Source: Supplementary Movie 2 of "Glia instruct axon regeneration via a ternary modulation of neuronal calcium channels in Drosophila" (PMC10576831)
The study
The authors cut single axons of sensory neurons in the larval body wall with a two-photon laser, and test how calcium activity, calcium channels and the surrounding glia bear on whether the axon regrows. They compare two neuron classes: class IV (C4da, sensing harsh touch and heat) and class III (C3da, sensing gentle touch).

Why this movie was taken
It is the class III part of that comparison, filmed after axon injury; the methods give 24 h after injury for such recordings. The neuron carries a membrane-targeted calcium sensor (myr::GCaMP6, brighter when calcium rises). One panel, intensity shown in false colour, apparently dark blue for low through to green and yellow for high (no colour key is given). The larva is not anaesthetised, only held in clay under a coverslip, so it can move. Each time point is a shallow z-stack (4 µm) focused on the cell body; 80 frames, about 3 s apart, about 4 min in all. Scale bar 20 µm.

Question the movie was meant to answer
Does calcium in the injured class III neuron change over these minutes, and if so, where and when?

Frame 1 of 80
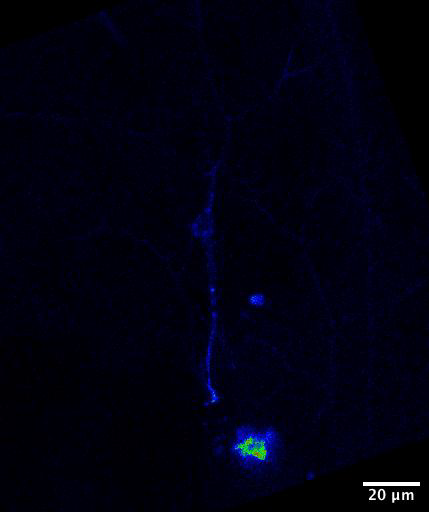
This is a class III sensory neuron in the larval body wall. Its dendrites normally detect gentle touch, and deformation opens mechanosensitive channels. The resulting depolarization lets calcium in through voltage-gated channels and sends spikes down a single axon toward the ventral nerve cord. Here the laser has cut that axon, probably about a day earlier, so the soma keeps only a stump. The faint cell body gives off thin dendrites, and a process runs about 60 µm from it to a small, slightly swollen, hooked end that I read as the cut axon's tip.

Injury itself floods an axon with calcium, but by 24 h that wave should be long over. The question is whether the neuron now produces new calcium rises, which could feed regrowth programmes, or stays quiet. Class III axons largely fail to regrow after peripheral injury, whereas class IV axons regrow robustly (PMC7567606).

At this moment the neuron looks close to rest: myr::GCaMP6 is low in the soma and dendrites and only modestly higher along the stump and at its tip. Because the sensor sits in membrane, folded or piled-up membrane at the tip could explain that without higher calcium. The intense patch centred about 23 µm beyond the tip is probably autofluorescent scar or debris at the lesion, not neuronal calcium.

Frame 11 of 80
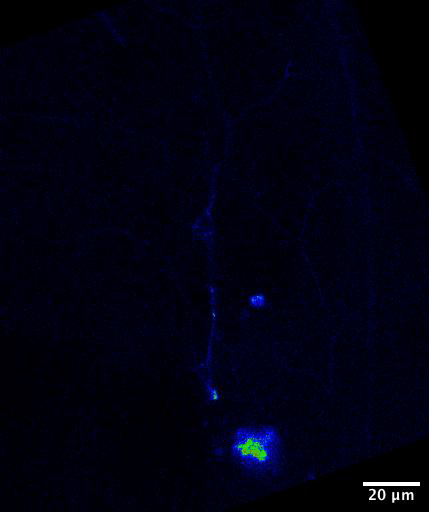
The injured neuron brightens briefly and broadly at about 0:12–0:15, just after the body wall moves. The cut tip swings about 2.5 µm toward the lesion and the stump bows. Over the next two time points myr::GCaMP6 rises by about half in the soma and proximal dendrites and more than doubles in the stump nearest the soma, then falls over roughly 10–15 s. Stretch-gated depolarization opening voltage-gated channels across the cell would produce this spread and decay. Gentle touch is known to raise calcium only slightly in class III neurons (PMC9502035), so a weak rise is what a touch response should look like.

A shift in depth remains a serious alternative. The larva is not anaesthetised, the stump looks sharper while it is bright, and side branches appear or strengthen at the same moment while others stay as faint as before. The round body beside the stump hardly changes, but it may lie at another depth.

Afterwards the soma and dendrites fall below their starting level and the stump's shaft ends dimmer, while the cut tip ends brighter and more compact. This could be a small local calcium entry at the cut end, but its hook also changed outline, so membrane tilting through the shallow stack explains it as well. The small beads along the stump keep their spacing, as fixed swellings would, rather than travelling like cargo.

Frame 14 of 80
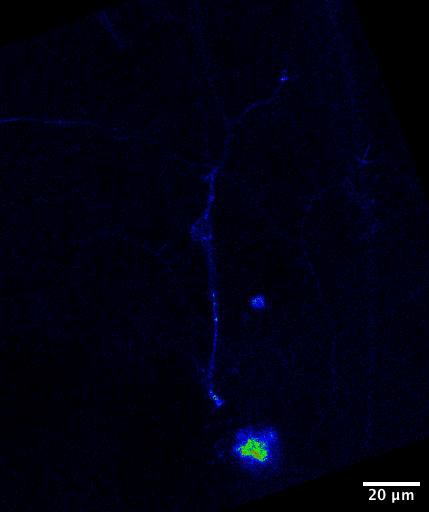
The injured neuron repeats the weak, cell-wide brightening, again just after the body wall moves. The soma and dendrites first stay dim. The cut tip and the nearby round body then shift about 1 µm toward the lesion, and within the next 3 s step myr::GCaMP6 rises by about 70% in the soma and by more than half in the stump, while the proximal dendrites nearly double. That is the pattern expected if stretch of the dendrites depolarizes the cell and opens voltage-gated channels throughout it.

Against this, a long side dendrite and a distant tuft of branches also come into view while other fine processes stay faint, as when the larva brings a different depth of skin into the stack. The round body beside the axon and the lesion patch hardly change, so overall detection is steady, but they may lie at other depths. That two such rises have each followed a movement ties them to the movement, without showing whether calcium or focus is the link.

The cut tip loses its compact bright spot as the tissue moves and lies longer and more oblique, which favours tilting membrane over sustained local calcium entry there.

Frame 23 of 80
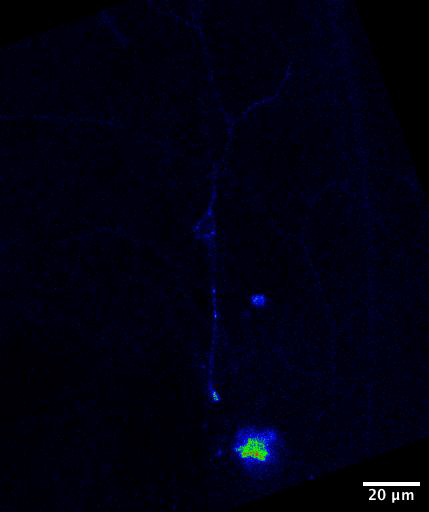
The injured neuron lets the last brightening fade and then produces another of about the same size. myr::GCaMP6 stays raised in the soma, proximal dendrites and stump for one more time point and falls over the next 6–9 s. About 20 s after the last peak the body wall moves again, carrying the cut tip and the round body about 2 µm toward the lesion. One step later the soma and proximal dendrites are again about half brighter or more, and the stump near the soma about doubles. The rise decays over roughly 10 s.

The same long side dendrite and the branches beyond the soma strengthen again, and a further branch toward the edge of the field appears with them. A touch response would return this way with each stretch, and so would a body wall that carries the same structures through the stack with each contraction. The peak comes one time point after the largest shift and outlasts it, which suits a calcium response, although tissue depth may recover more slowly than sideways position.

The cut tip lies long and oblique while the tissue is displaced and returns to a short, compact, brighter spot afterwards, even as the soma dims. Stacked membrane viewed end-on explains this best, though weak local calcium entry remains possible. The tip shows no advance beyond tissue movement.

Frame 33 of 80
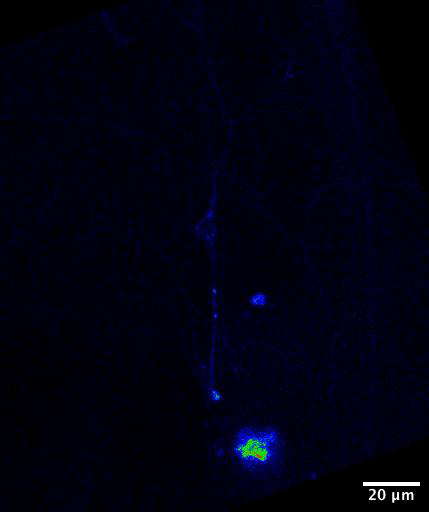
The injured neuron shows only a smaller version of the earlier brightenings in this half minute. About midway the body wall shifts, and the stump bows while its tip lengthens and moves nearly 2 µm toward the lesion, recovering within about 6 s. That is elastic tissue movement, not axon extension. myr::GCaMP6 in the proximal dendrites and stump rises by about 40% and fades within about 10 s, while the soma gains little more than 10%.

A touch-evoked depolarization should reach the soma too, so this weaker soma response to a similar movement fits a change in skin depth at least as well as calcium. A response that adapts to repeated stretch could also shrink this way. The forked dendrite on the lesion side stays bright before and after the shift and then fades late while the soma barely changes, again favouring skin depth. The cut tip ends compact but somewhat dimmer, weakening the earlier link between compact shape and brightness, so its signal probably depends on depth and tilt together. The beads along the stump keep their spacing, consistent with fixed swellings.

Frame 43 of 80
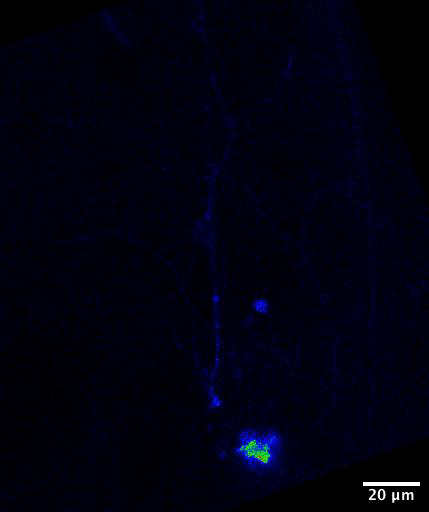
The injured neuron brightens once more after body-wall movement, less in the soma than in the first minute. The tissue shifts first by about 2 µm, bending the stump while the soma stays dim. One time point (about 3 s) later, myr::GCaMP6 is about 30% higher in the soma, about half higher in the proximal dendrites and stump, and clearly higher in the forked dendrite; most of this fades over the next 6–9 s. Stretch could open mechanosensitive channels and trigger a short burst of spikes. However, a thin process beside the stump appears at the same moment, so a change in depth explains it at least as well.

These shifts have returned about every 23 s since the start, so they are probably contractions of the body-wall muscle. A neuron firing on its own rhythm would not be expected to wait for each one.

A further shift ends the interval without brightening as yet: the soma and beads blur and the tip dims, as expected from defocus. The tip and the nearby round body move together by about 2 µm, so the tissue has shifted and the axon has not grown.

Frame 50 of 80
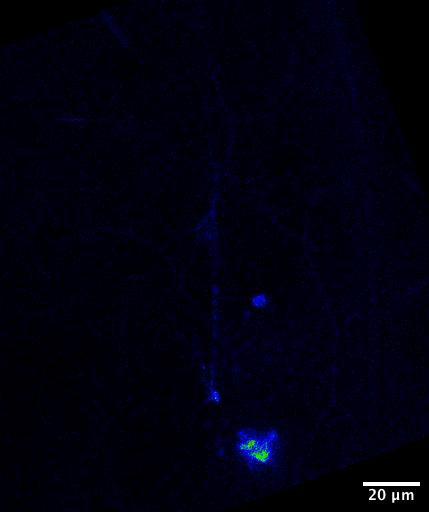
The injured neuron settles back to low calcium after another short brightening that follows body-wall movement. As the bent stump recoils and straightens, myr::GCaMP6 rises modestly in the stump, soma and nearby dendrites within one time point, and most of that is gone about 9 s later. A stretch-evoked burst of spikes could do this. However, the thin process beside the stump reappears with it, as it did last time, so I favour tissue returning to focus.

For the rest of the interval the soma stays dim and the shaft fades to separate beads, while the cut tip keeps its signal. Piled membrane at the tip would outlast the shaft this way, though a small standing calcium entry there cannot be excluded. The tip and the round body move back together by about 2 µm while the lesion patch hardly moves, so the tissue has recoiled; the axon has neither retracted nor regrown.

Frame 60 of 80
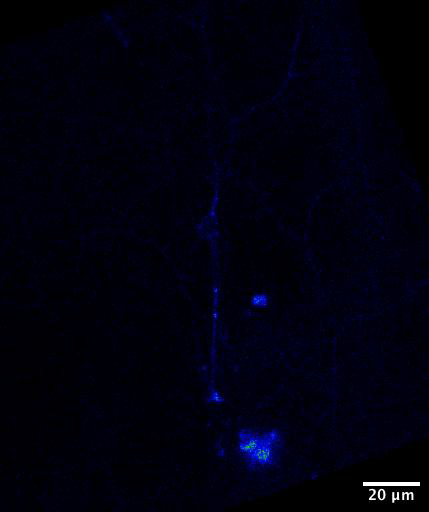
The injured neuron remains near rest, and the slow changes over these 30 s fit skin drifting through the stack better than calcium signalling. The stump and two of its beads strengthen gradually and a long dendrite beyond the soma comes into view piece by piece, while the soma stays a dim outline. Depolarization should raise myr::GCaMP6 in the soma as well, within a time point or two. Dendrites also cannot grow tens of micrometres in about 15 s, so this branch was already there. No body-wall shift occurs in this interval, and no broad brightening occurs either.

The lesion patch dims steadily over the same period. Simple bleaching is an unlikely main cause, because the patch held its signal for roughly the first two minutes and because the round body and the stump brighten while it fades. A tilt or change in depth explains the opposite trends more simply. A slow, weak calcium rise confined to the neurites cannot be excluded.

The cut tip flickers and ends with a broader foot but does not advance, and the two beads hold their places, so I see neither regrowth nor transport.

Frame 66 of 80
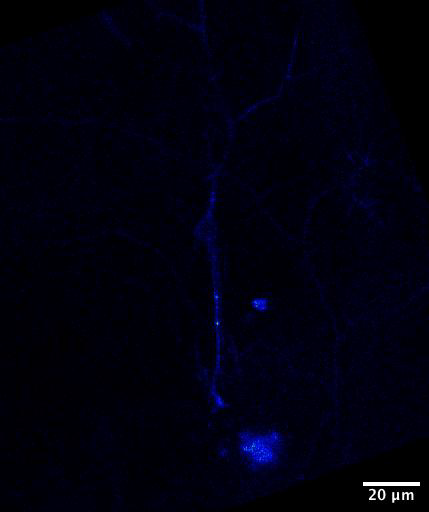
The injured neuron stays near rest for about four time points. Then, as the body wall shifts for the first time in about a minute, it shows another brightening that reaches many branches but hardly involves the soma. The stump bows at the next-to-last view, and myr::GCaMP6 begins to strengthen in the stump and the forked dendrite. One step later the stump is about half brighter than before the shift, the proximal dendrites and a bead are brighter, and the signal reaches branches well beyond the soma. Stretch-gated depolarization opening calcium channels throughout the cell could produce this spread.

However, the soma gains less than a fifth, where such a depolarization should raise it with the dendrites that join it. Fine processes beside the stump reappear as in the earlier episodes, and the tuft of distant branches emerges again where little was visible. The lesion patch meanwhile keeps dimming. Skin moving to a new depth therefore explains this better. The quiet minute before it also shows that the brightenings come with movement rather than on their own.

The cut tip lengthens obliquely and moves 1–2 µm toward the lesion, much as the round body moves, so this is tissue displacement, not regrowth.

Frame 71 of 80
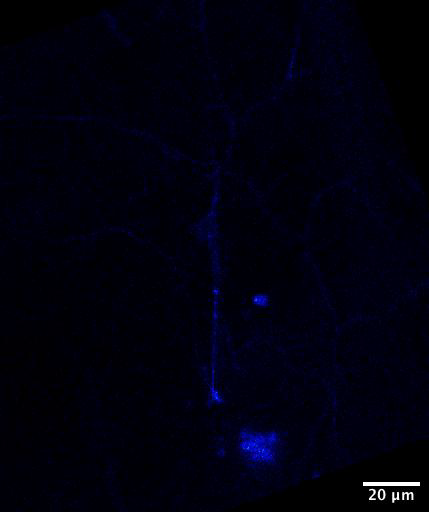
The injured neuron's dendrites and stump fall back toward rest after the weak brightening, but the parts of the cell do not do so together, which argues against a calcium burst. myr::GCaMP6 in the stump's shaft is already falling at the first view, while the proximal dendrites peak there and decline over the next 9 s or so. The soma instead stays slightly raised for about 12 s and dims only at the end, and the outer part of the forked dendrite is brightest about 9 s in. The distant tuft is largely gone within about 12 s. Pumps and exchangers clearing calcium after a few spikes should lower the signal everywhere from about the same moment.

Over the same seconds the long side dendrite on the opposite side becomes clearer all the way to its junction near the soma. One cell recovering from a shared depolarization should not dim in one branch while brightening in another, so skin tilting through the stack is the better explanation; a small calcium rise hidden beneath it remains possible.

The bowed stump straightens within about 6 s, and its tip and beads move back toward the soma by about 2 µm. The round body shifts the same way by about a micron, so this is elastic recoil rather than retraction. The tip keeps its signal better than the shaft, as before, and shows no regrowth.

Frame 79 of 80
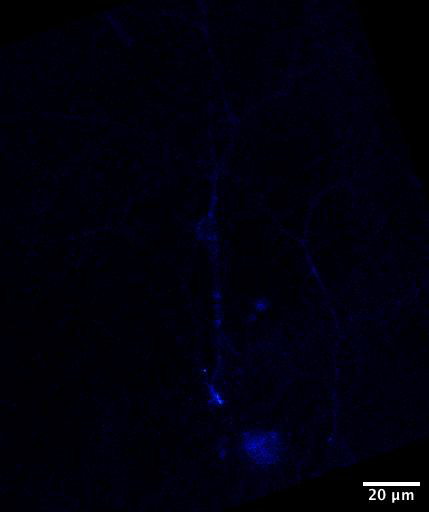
The injured neuron stays close to rest until the last step, with no burst that spreads and lasts. myr::GCaMP6 in the stump's shaft weakens over about 20 s and the soma thins to an outline. A long dendrite running past the lesion side sharpens while the opposite side dendrite and the forked dendrite fade, and the round body and lesion patch blur and lose about a third or more of their signal. That again suggests skin tilting through the stack.

At the last step the body wall shifts by a micron or two. The soma brightens by about 30% in the same view, while the forked and opposite side dendrites stay faint. The start of a stretch response could do this, but so could the soma moving back into the stack. The cut tip turns oblique with the movement without clearly changing brightness, after having brightened slowly over the preceding time points while the shaft faded. A fine process running back from the tip, with a small persistent spot about 10 µm away, may be part of its hook or a neighbouring neurite; its appearance is too abrupt for growth.

Small or very brief calcium events, especially at the tip, remain possible.

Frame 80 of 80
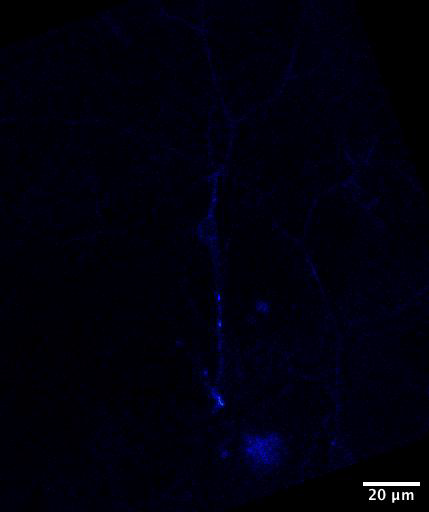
The injured neuron ends the movie with one more weak brightening after body-wall movement, which I again attribute mainly to skin moving back into the stack. Within one 3 s step, myr::GCaMP6 sharpens in the stump and its two beads, and dendrites beyond the soma reappear as far as their branch points. The soma adds nothing at this step but keeps the small gain it made one view earlier, as the tissue shifted. Depolarization could open calcium channels across all these parts, but it should do so together, within a time point. Meanwhile the opposite side dendrite stays faint and part of the long dendrite past the lesion side blurs, even as the distant tuft returns. Since recording stops here, there is no decay to test for a short burst.

The beads keep their roughly 9 µm spacing, as fixed swellings would. The cut tip stays the brightest part of the neuron without advancing; piled membrane is the likeliest reason, though steady local calcium entry cannot be excluded. Overall, this class III neuron shows weak brightenings only when the body wall moves and no convincing calcium burst on its own in four minutes, but events shorter than the sampling interval could be missed.

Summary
A class III neuron turns skin deformation into depolarization through mechanosensitive channels, and voltage-gated channels then admit calcium. After axotomy, such activity could feed regrowth programmes. Here the neuron keeps a process about 60 µm long, which I read as the axon stump, and stays near rest for most of four minutes. myr::GCaMP6 is low in the soma and dendrites and strongest at the cut tip for much of the time.

Weak, broad brightenings peak at about 0:15, 0:39, 1:00, 1:24, 1:45, 2:09, 3:18 and 3:57. Each follows or accompanies a 1–2.5 µm shift of the body wall, usually by one time point. The shifts come about every 23 s until 2:06, stop for about a minute, then return twice. The first three raise the soma by about half or slightly more; later ones raise it less. All but the last, where recording ends, fade within roughly 10–15 s. The tip changes outline and moves with neighbouring tissue, without extending. The lesion patch holds its signal for about two minutes and then loses roughly two thirds of it.

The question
The movie answers partly. I see no calcium burst that arises on its own: in the minute without shifts (frames 45–63) there is no broad brightening. In the study's class IV recording, the soma signal jumps two- to threefold, repeatedly, with almost no tissue movement, and nothing here resembles that. What remains is the movement-linked rise, largest at frames 5–6, 14 and 21. It spreads through soma, dendrites and stump, peaks after the shift and outlasts it, as a weak touch response would; gentle touch is known to evoke low calcium in class III neurons (PMC9502035). But other branches appear or vanish with it, and later the soma and branches change out of step (frames 67–71, 79–80), as when skin moves through the shallow stack. I favour focus, especially for the later episodes, without excluding a small stretch-evoked calcium rise. Without a reference label the two cannot be separated, and one neuron cannot establish how the class behaves.

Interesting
The brightenings follow the body wall's rhythm. A touch neuron driven by the larva's own contractions, or skin carried through the focal plane by them, would both look like this. Co-expressing a calcium-insensitive membrane marker for ratio imaging, and repeating the recording with the muscles paralysed, would decide.

The cut tip stays brighter than most of the shaft, even when the soma is faint (frames 23, 50, 80). This could be piled membrane or steady calcium entry at a poorly resealed or channel-rich end. The mechanosensitive channel Piezo gathers at the injured tip in about half of class III neurons (PMC12680355). I am confident of the signal, but not of its cause; the same ratio imaging, with Piezo removed or with external calcium removed in a fillet, would test it.

Two beads in the stump keep roughly 9 µm spacing across four minutes. They could be stalled organelles or injury swellings; I am fairly sure they are stationary. Mitochondrial and microtubule markers, compared with uninjured axons, would test this.

The lesion patch fades only after about two minutes of steady signal, so simple bleaching is a poor explanation. Changing depth or declining calcium in a severed fragment could explain it; I favour depth, with low confidence, since the nearby round body also fades late. Deeper stacks and larvae lacking GCaMP would distinguish them.

